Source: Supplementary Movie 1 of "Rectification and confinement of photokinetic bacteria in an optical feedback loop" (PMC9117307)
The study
The authors use E. coli (strain AB1157 with the ATP synthase operon deleted) expressing the light-driven proton pump proteorhodopsin. In a sealed, oxygen-depleted chamber 10 µm high, swimming speed depends on local green light intensity. A feedback loop images the cells, turns each into a roughly round spot, shifts the spots and projects them back as green light after a short delay.

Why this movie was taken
It is the first demonstration of the loop, with every spot shifted the same way, towards the right of the image. Spot radius 3.8 µm, shift 5.1 µm, delay 0.2 s. Dark-field images of the bacteria are red; green marks bright projected light (4.6 mW per square mm); black is the dim background (0.2 mW per square mm). The far right margin of the view is dark. White traces are trajectories, made by superimposing images from the previous 2 s. Single panel, 10x objective; no clock or scale bar is visible in the frames supplied, and frame interval and playback speed are not stated.

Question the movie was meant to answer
Does the shifted light pattern affect how the bacteria move and where they are found over time, and if so, how?

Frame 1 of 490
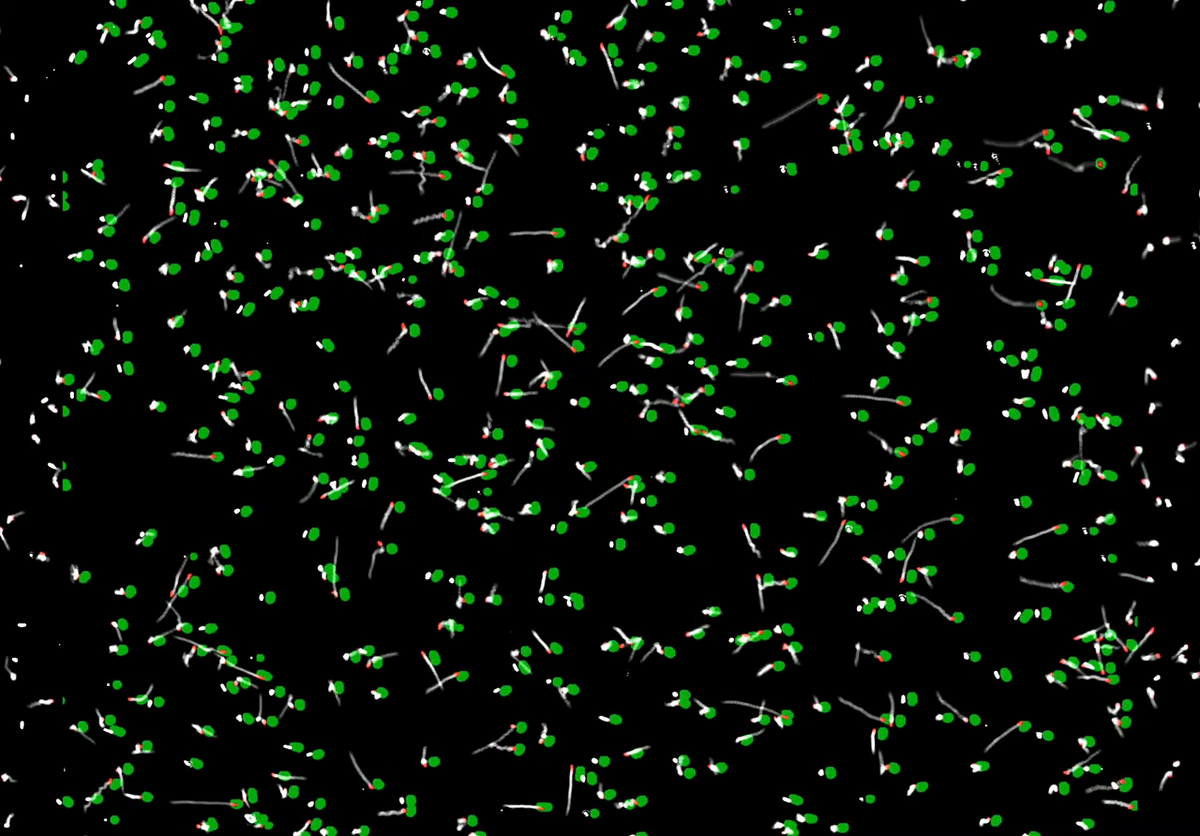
Each E. coli cell here is driven by light. Proteorhodopsin pumps protons out of the cell, and the resulting proton motive force turns the flagellar motors. With oxygen depleted, respiration contributes little. With ATP synthase deleted, that enzyme can neither drain the proton gradient nor rebuild it by hydrolysing ATP, so swimming speed should follow local green light closely. Runs are interrupted by tumbles or slow turning, which reset a cell's direction.

The experiment makes illumination depend on heading. A spot reaching 3.8 µm from its centre but displaced 5.1 µm should miss a stationary cell. A cell swimming rightward at, say, 10 µm/s covers about 2 µm during the delay and enters its spot; a leftward swimmer moves further away. The test is whether this speed bias, without steering, produces net transport.

The population is still spread across the whole field. Speeds already differ with direction: many of the longest traces, some gently curved, end in cells at or inside a spot on their right, whereas many cells with short, compact traces lie just outside theirs. The latter are probably dimly powered, with some perhaps non-motile or stuck. Because the traces cover the previous 2 s, feedback was probably already acting, but one frame cannot establish drift or accumulation.

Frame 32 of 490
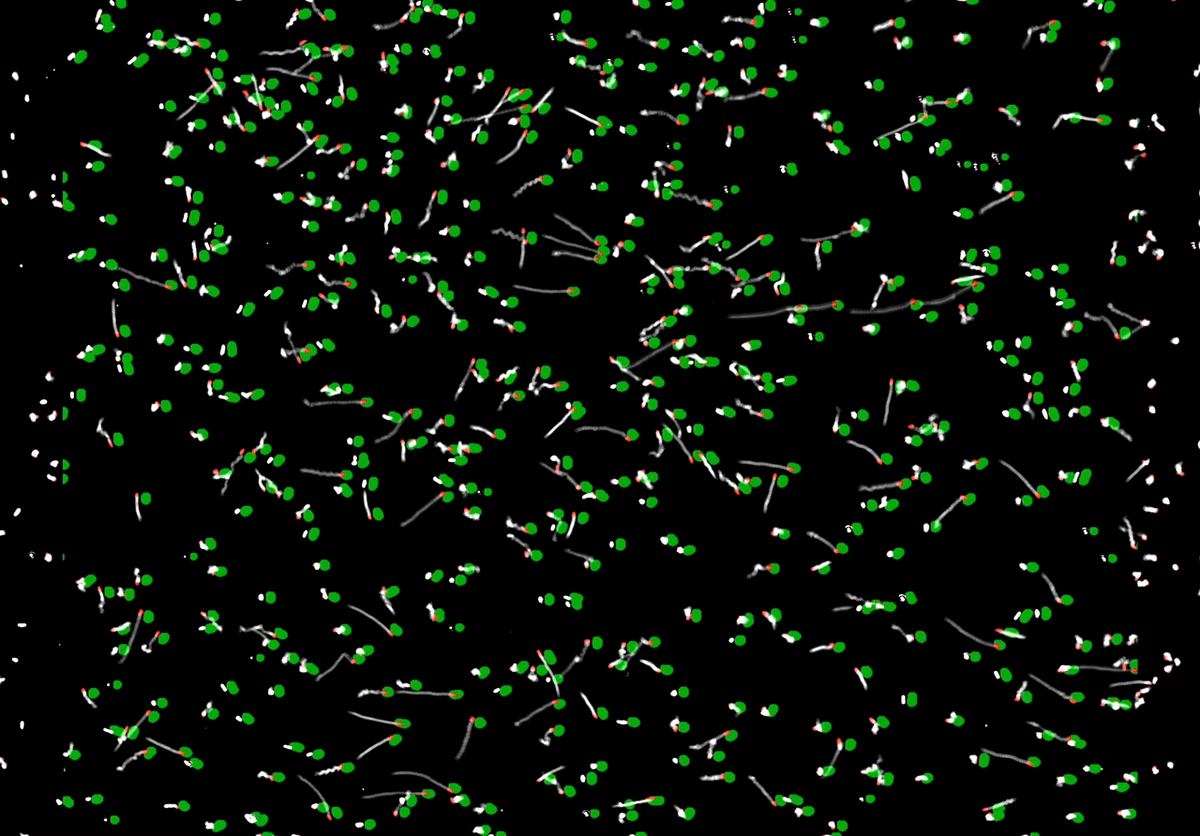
The light loop is now sorting cells by heading. Cells travelling rightward stay coupled to their own spots and keep proteorhodopsin pumping, so their motors probably remain well powered, while other headings lose that advantage. Most of the longest traces now end rightward with the cell at or inside its spot, and leftward displacements are mostly short. Oblique and some nearly vertical runs remain, so light is biasing speed rather than steering.

One cell with a zigzag track in the upper-middle region advances rightward through the whole interval, by roughly three trace lengths (about 6 s). Its wobble probably reflects an off-axis flagellar thrust that turns the body as it swims. By contrast, some cells hold their positions beside their spots throughout, supporting the suggestion that a subset is stuck or non-motile.

In the unlit right margin most cells leave only compact traces, as expected if proton motive force falls without bright light. Directed transport is visible, but the population remains broadly spread, with no clear accumulation yet.

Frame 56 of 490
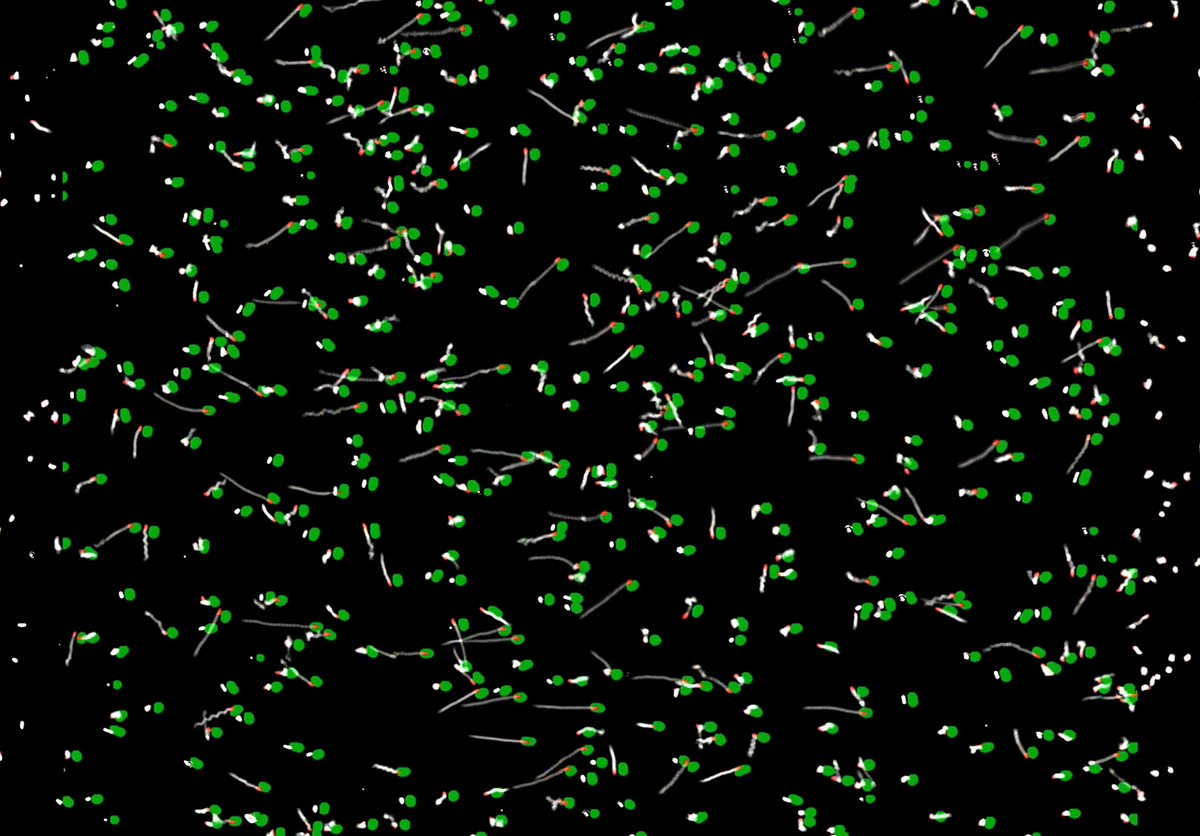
The directional bias persists because the loop rewards a heading without correcting it. A wobbling cell above mid-field keeps advancing rightward, covering about two trace lengths (roughly 4 s), probably because its own motion keeps returning it to bright light and sustaining proteorhodopsin pumping. Nearby, another cell swims almost straight upward for the whole interval with virtually no rightward displacement, which argues both against steering and against a bulk flow carrying the population.

Speed follows heading: many rightward runners now leave traces about twice as long as those of cells crossing perpendicular to the shift. A perpendicular swimmer gains no separation-closing motion toward its spot, so its motors are probably driven by a weaker proton motive force.

Cells in the unlit right margin leave mostly compact traces, so arrivals there should lose speed and linger. A loose group sits in its lower part, but the change is too small to call accumulation, and most cells remain spread across the lit field.

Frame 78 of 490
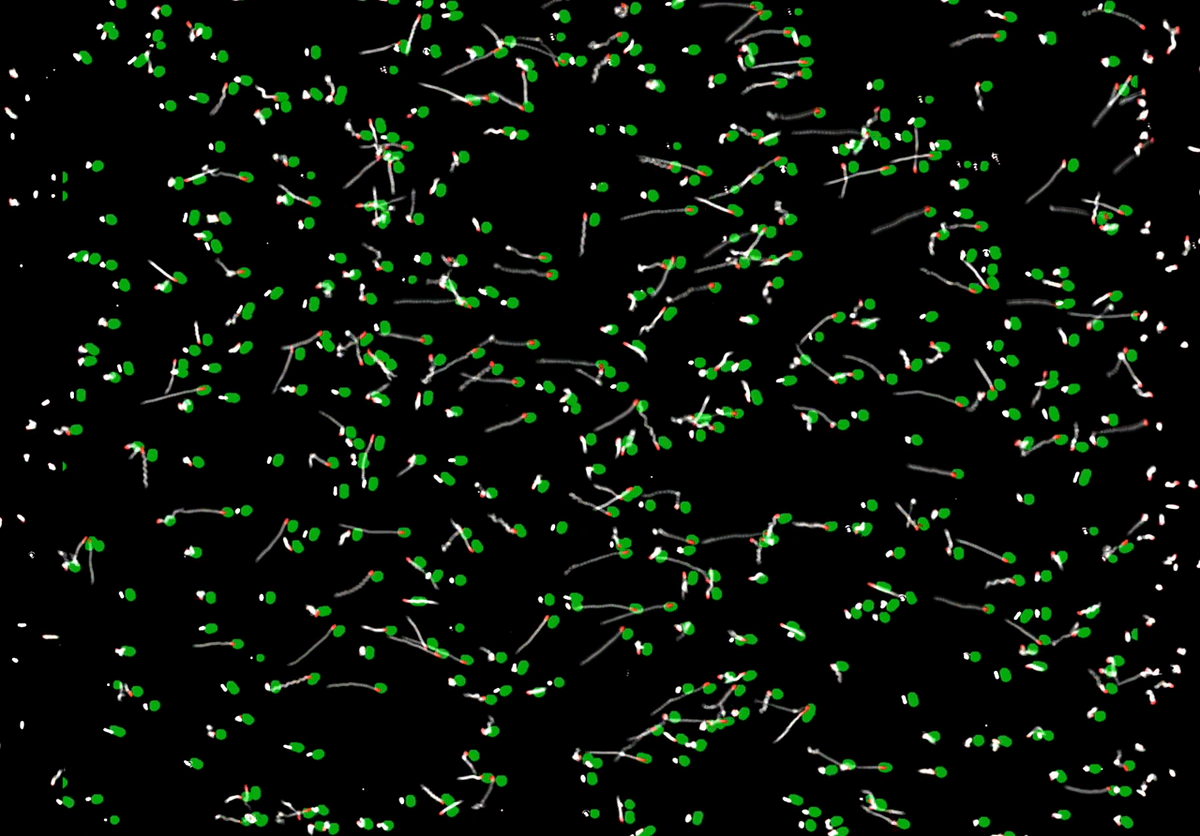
The loop rewards a range of headings around rightward rather than one exact direction, because a cell needs only to swim into its spot before the delayed pattern is updated. One runner starts obliquely, up and to the right, then gradually curves to almost straight rightward, staying at its spot with nearly unchanged trace length. Its turn probably reflects rotational diffusion or hydrodynamic interaction with the chamber walls, since light only sets motor power.

Two cells swimming straight upward beside their spots cover only about half that runner's path and gain no rightward ground. They still move, presumably on the weaker proton motive force available in dim light. This extends the earlier point: perpendicular swimmers are slowed, while oblique ones can stay powered.

Several traces now lead from the lit field into the unlit right margin, and most cells within it barely move. It now holds about 46 cells, against about 31 at the start, while the far left strip has not gained any. The rise is steady but still small, so this is an early sign of accumulation at the downstream side.

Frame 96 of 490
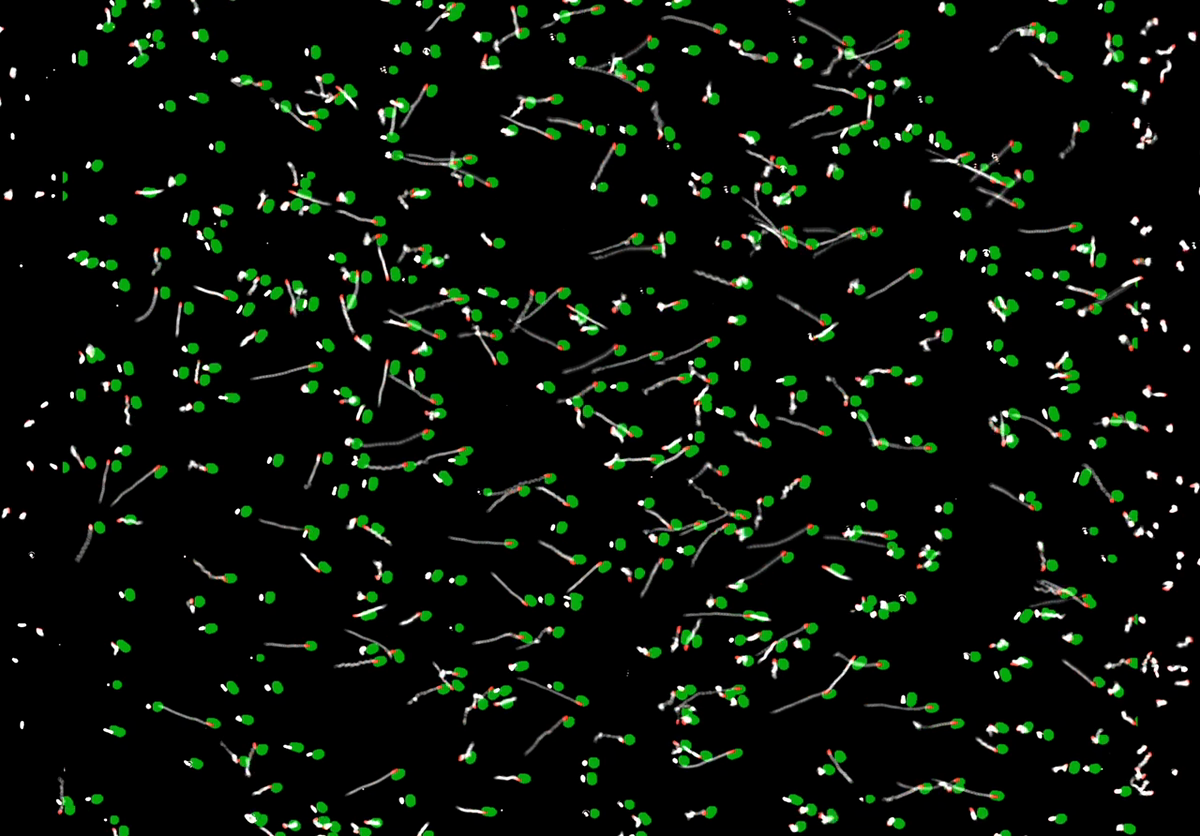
Spots are not private to the cell that made them, so cells that swim close together can share light. Two rightward runners near mid-field converge until their spots merge, then separate again, both still at spots after covering nearly two trace lengths. Their motors evidently stayed powered throughout.

Turning can also recruit a cell into the loop. One of the upward swimmers above mid-field gradually veers up and to the right, ending inside its spot. Because it keeps moving through the turn, this looks like gradual rotation rather than a tumble. Its speed rises only slightly, so its proton motive force gained little, or was not very low beforehand.

The far left strip also lacks spots, giving a useful internal comparison, because cells leaving the lit field should slow there just as they do on the right. It holds about 23 cells, slightly fewer than at the start, whereas the right margin has risen to about 52 from about 31. Slowing in the dark alone should fill both edges alike, so the one-sided gain points to rightward transport.

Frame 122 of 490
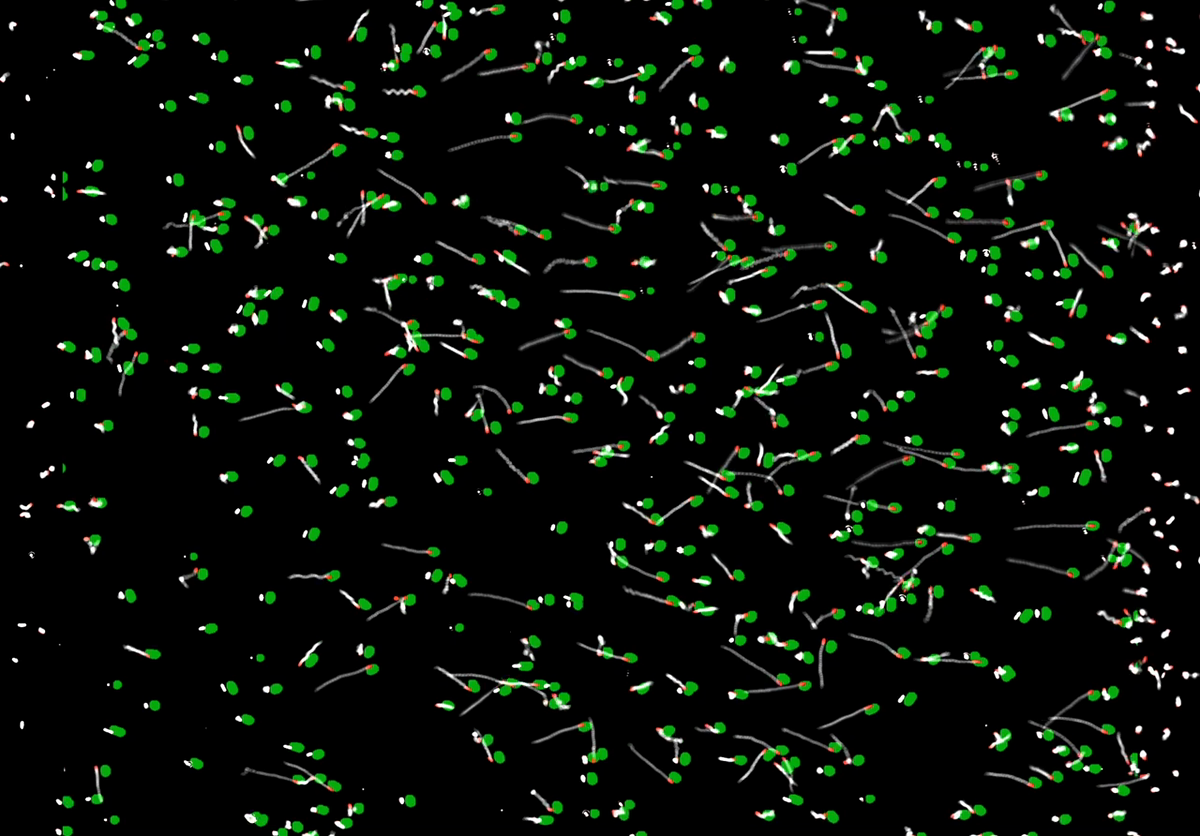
The upstream side of the lit field has lost about half of its swimmers since the start and is still thinning. Long traces have become few toward the left, while many of the cells that remain there sit beside their spots exactly where they were before, so they are probably stuck or non-motile. Almost no swimmers enter from the unlit left strip, so departing runners are poorly replaced. Meanwhile, more long rightward traces occupy the right part of the lit field, as expected if the mobile population is shifting downstream. Rightward headings now make up about half of all swimming, at roughly 13 µm/s against 5 to 6 µm/s for other headings, giving the swimmers a mean rightward drift near 5.6 µm/s, the strongest so far.

The zigzag swimmer near mid-field shows how steady individual transport can be: it keeps its heading, rightward with a slight downward slope, and covers about two and a half trace lengths. A second wobbling cell near the top advances more slowly although it is at its spot, so light alone does not set net speed; propulsion geometry probably matters too. The right margin now holds about twice its starting number of cells, so depletion upstream and accumulation downstream are both visible.

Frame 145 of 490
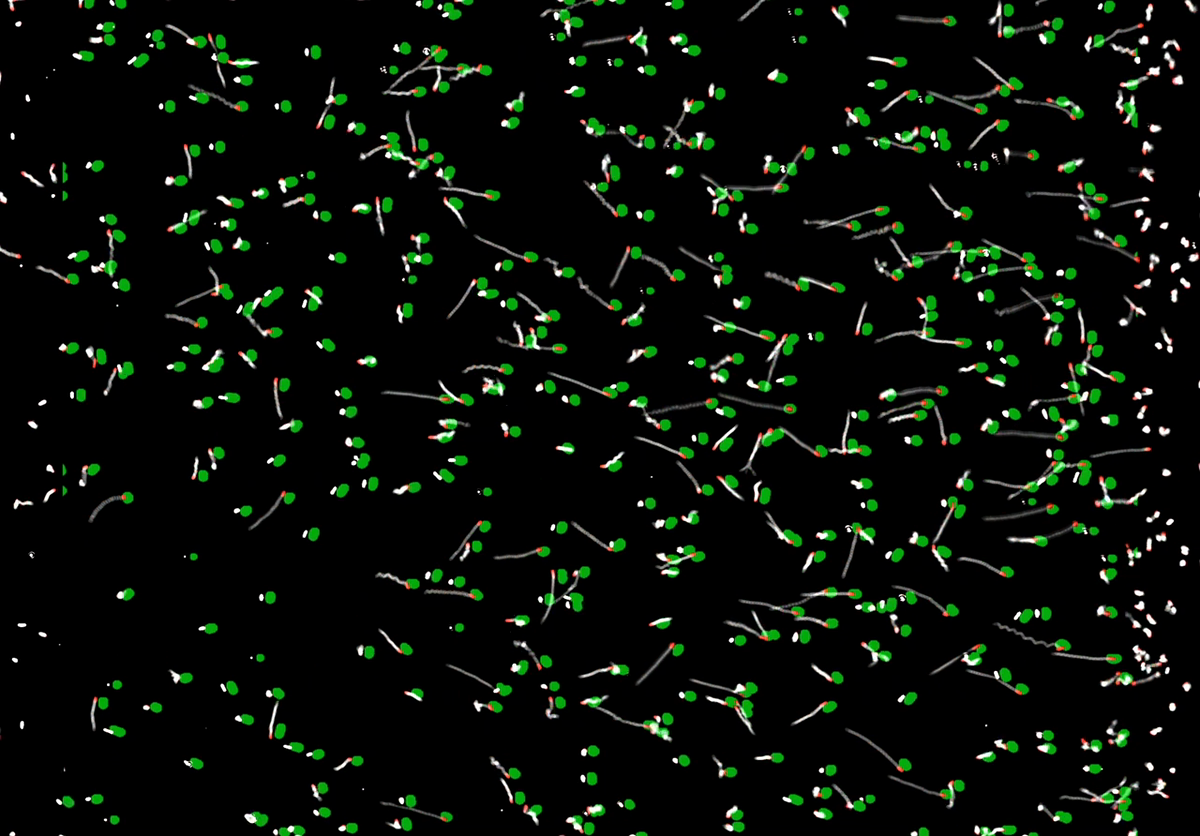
The mobile population keeps shifting downstream. The lower-left lit field has lost most of its long traces, leaving mainly cells that hold position beside their spots, while long, mostly rightward traces have become more numerous in the right third. The zigzag swimmer keeps its slightly downward heading and advances another two trace lengths or so, evidently with its motors still powered.

The far left strip supplies an occasional swimmer. One enters the lit field near the upper left, and another follows. The first cell's trace is only about half as long as those of good runners, probably reflecting weak power before it acquired a spot.

At the opposite boundary, runners cross into the unlit margin, where most cells still leave compact traces. Its inner edge is visibly more crowded than at the start, holding more than twice as many cells, consistent with arrivals slowing there as their proton motive force decays. Some cells already swim back out, but crossings into the margin clearly outnumber returns, so it keeps a net gain.

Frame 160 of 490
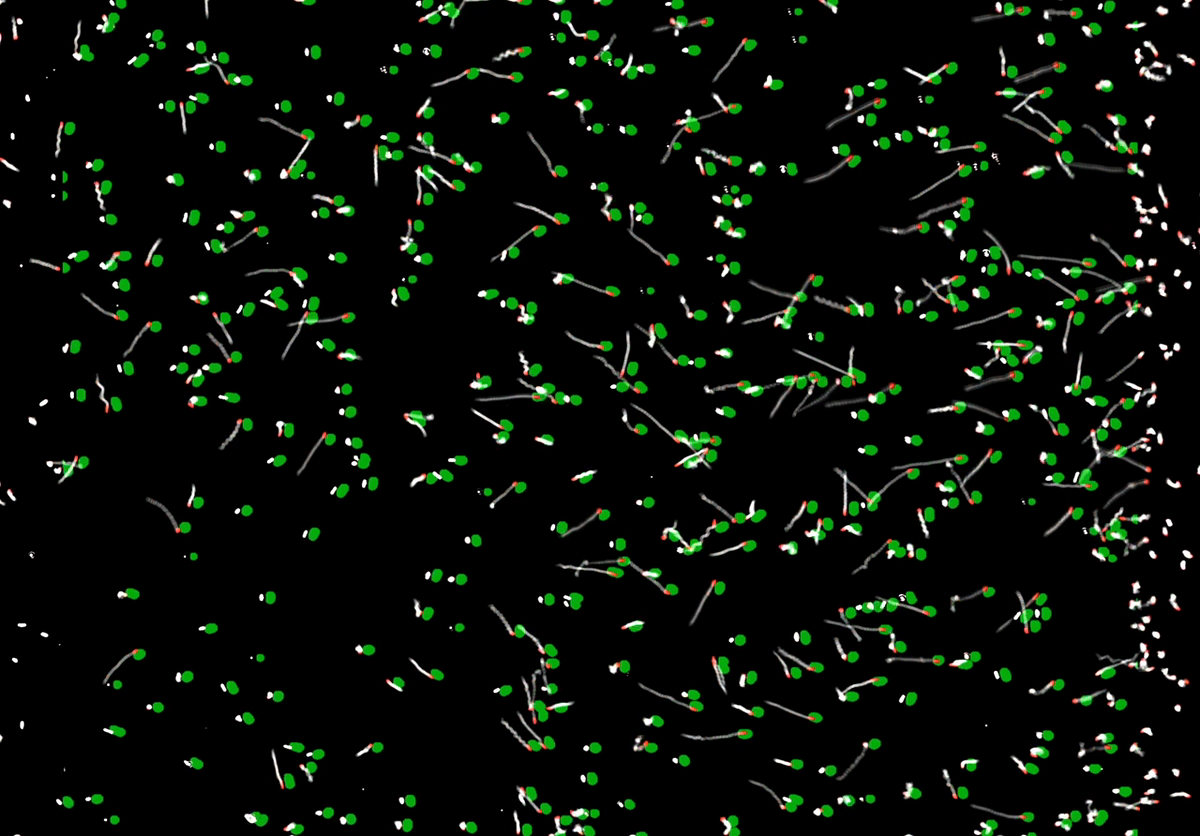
Cells that the loop carries out of the lit field lose the power that brought them there. The zigzag swimmer reaches the unlit margin and its trace contracts to roughly half its earlier length, as expected if proteorhodopsin slows and motor speed falls with the proton motive force. In other E. coli powered by proteorhodopsin and lacking ATP synthase, swimming collapses in under a second in the dark and cells collect just outside lit areas (PMC5823856). Other long rightward traces end at the same boundary, and the margin's inner edge now holds nearly three times its starting number of cells, so slowing there is trapping arrivals.

On the upstream side, the lower-left lit field is now almost reduced to cells holding position. The swimmer that entered from the left strip keeps moving with a slightly longer trace, perhaps reflecting better power, while its follower reaches the lit boundary.

One far-left runner curves smoothly clockwise, from up-right to down-right, without losing much speed. Steady circling is typical of E. coli near a wall, so hydrodynamic turning probably contributes alongside rotational diffusion.

